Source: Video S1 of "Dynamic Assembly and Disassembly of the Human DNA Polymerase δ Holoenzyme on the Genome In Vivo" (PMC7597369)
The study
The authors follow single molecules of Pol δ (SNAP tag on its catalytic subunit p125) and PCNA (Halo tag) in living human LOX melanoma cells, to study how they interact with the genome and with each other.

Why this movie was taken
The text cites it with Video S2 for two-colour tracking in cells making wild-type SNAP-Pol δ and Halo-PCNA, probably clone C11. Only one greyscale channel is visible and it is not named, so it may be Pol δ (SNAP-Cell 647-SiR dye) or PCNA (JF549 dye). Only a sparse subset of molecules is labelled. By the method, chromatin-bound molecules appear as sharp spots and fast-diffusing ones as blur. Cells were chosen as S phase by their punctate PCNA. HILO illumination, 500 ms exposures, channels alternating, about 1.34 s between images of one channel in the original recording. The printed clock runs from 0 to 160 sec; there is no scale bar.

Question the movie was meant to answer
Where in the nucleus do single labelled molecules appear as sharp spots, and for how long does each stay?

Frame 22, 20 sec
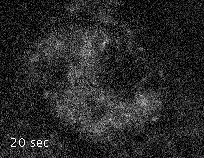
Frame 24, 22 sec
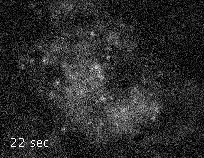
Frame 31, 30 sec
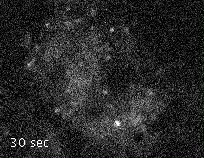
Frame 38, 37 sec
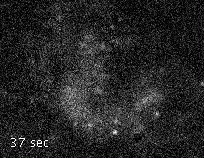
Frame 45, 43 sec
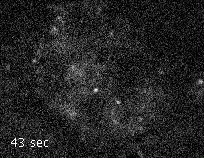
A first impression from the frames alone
One small chromatin zone is occupied again and again through most of the movie, with a slow shift in position. Seen: spots lie here at 17 to 22 sec, 59 and 64 sec, about 99 to 125 sec and 134 to 142 sec. The notes link only the last two periods. On the sheets the early spots lie about a spot-width nearer the central haze than the late ones, as if the preferred place drifts over two minutes. Inference: this may be a replication domain that keeps offering binding places while its chromatin creeps, or while synthesis moves to a neighbouring origin. It would be a second hot site, lasting longer than the lower-margin one. It could also be several unrelated places close together, found by looking for coincidences.

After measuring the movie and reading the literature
Three binding events near one nuclear spot
Labelled replication proteins held to chromatin three times in one narrow strip of a single nucleus, each time further right than nuclear motion explains, but three visits somewhere is ordinary for such a movie and the paper already reports sites of repeated binding.

The count speaks against the proposed hot site. Three binding events in one strip of one nucleus is more than the local haze predicts (0.25 within 3 px), but some site with three or more appears in 72% of haze-matched random movies. The answer does not improve with other detector settings: always three events, with a search-wide chance of 0.35-1.00.

The spots themselves are real. The strip is occupied at f17-25, f57-65 and about f95-145, and empty between. The last two periods in the notes are one run of about 45 frames with short gaps. Whether that is one molecule or a relay is unknown. It is far longer than the 12-14 s stable residence reported for wild-type Pol delta, which leaves the channel identity inferred, not shown.

The shift is real too: +5.9 px right and +2.3 px down, about half a micrometre if pixels are 84 nm. A dust speck stays still, and bound molecules elsewhere predict only +1.8 right and 2.2 up. Nuclear movement therefore does not explain it. Correcting for that movement puts the visits further apart, which also goes against one fixed place. The shift occurs mostly between visits; within the long run the spot barely moves. A one-way order means little: 4 of 5 revisited sites show it after correction, although only this one has a large raw shift.

Taken as a population, binding in this movie is clustered: 19 separated pairs against 6.6 expected, in all six settings. This is what the authors plot as Pol delta hubs in Fig 6, with revisit latencies in Fig S4. It appeared in 1 of 3 other movies by my test. The strip's three events, spread over about 480 nm, do not fit a 168 nm hub window.

Video S2 shows the same nucleus in the other channel. A tongue of signal near the strip appears to become a thin strand, and the nearest held molecule moves slightly more than the nucleus. Both allow local creep, as does published S-phase chromatin mobility. Against this, S2 haze registration shows no such movement, other neighbours barely move, and no DNA marker links the visits.

I favour neighbouring events linked by selection (about 60%) over one creeping domain (about 25%). Movement to another origin is untested. What is left beyond the paper is one unexplained shift at one place, needing the 22-minute recordings and a DNA reference.

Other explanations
(1) One replication domain revisited while its own chromatin creeps, about 25%. For: in S2 a tongue or strand changes shape here (strand/left-gap ratios 0.40/0.48 early, 0.55/0.26 at f111-130); its peak near the zone goes (103,92), (107,96), (109,96); the nearest S2 held molecule, 13 px away, moves +2.4, +1.2 px over f82-161 against global +1.3, -0.2; HeLa S-phase D of about 1.06e-3 um2/s allows about 0.4-0.7 um in 40-120 s by unconstrained extrapolation, an upper bound of mine; held molecules here have residuals up to 4.5 px over 35-80 frames. Against: S2 haze registration gives about 0 to -1 px over most comparisons, -2.5 to +0.5 at the extremes, not +6; early S2 peaks are weak (z 1.4-3.4); 7 other nearby S2 tracks move at most 1.9 px; no fiducial joins the visits over 31 and 34 empty frames.
(2) Synthesis moving to a neighbouring origin, about 6%. Proximity firing is modelled, but there is no DNA or origin label here: untested.
(3) Drift of the whole nucleus carrying one fixed site, about 4%. x is a third of that needed and y is opposite.
(4) Blinking of one held molecule, about 5%. Dark times are 31 and 34 frames and it must also move; the authors bridge only 5 s.
Focus change: not measured.

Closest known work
Nearest: PMC7597369 (source; opened). Same: repeated Pol delta binding at small hubs over seconds to minutes. Differs: fixed 168 nm windows over 22 min; no shifting site. What is left as new: only the shift of about 0.5 um across three events at one place, whose cause is untested.
PMC10617993 (opened, passages): S-phase HeLa chromatin motion near PCNA; gives the allowed distance, no polymerase visits.
PMC4725372 (opened, passages): single-molecule PCNA in replication foci, confinement radius about 110 nm; no revisits in the passages read.
PMC4829661 (opened, passages): model of domino-like origin firing; supplies rival 2.

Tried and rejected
Whole-nucleus drift as the cause of the shift. Later periods as separate visits (only the strict setting splits them). Coincidence with a sharp S2 spot: the S2 peak lies 3-5 px above the zone spot at f100-144. Zone as the strongest revisited site: (68,73) has 5 events and (115,120) has 4 within 3 px. One-way order as evidence of creep: 4 of 5 revisited sites show it. Small-window registration as a measure of local motion: channels disagree (S1 +3.5 to +5.5 px, contaminated by the spot itself; S2 near zero) and one fit ran to the search limit. Single-molecule step counting: not attempted, brightness too variable.

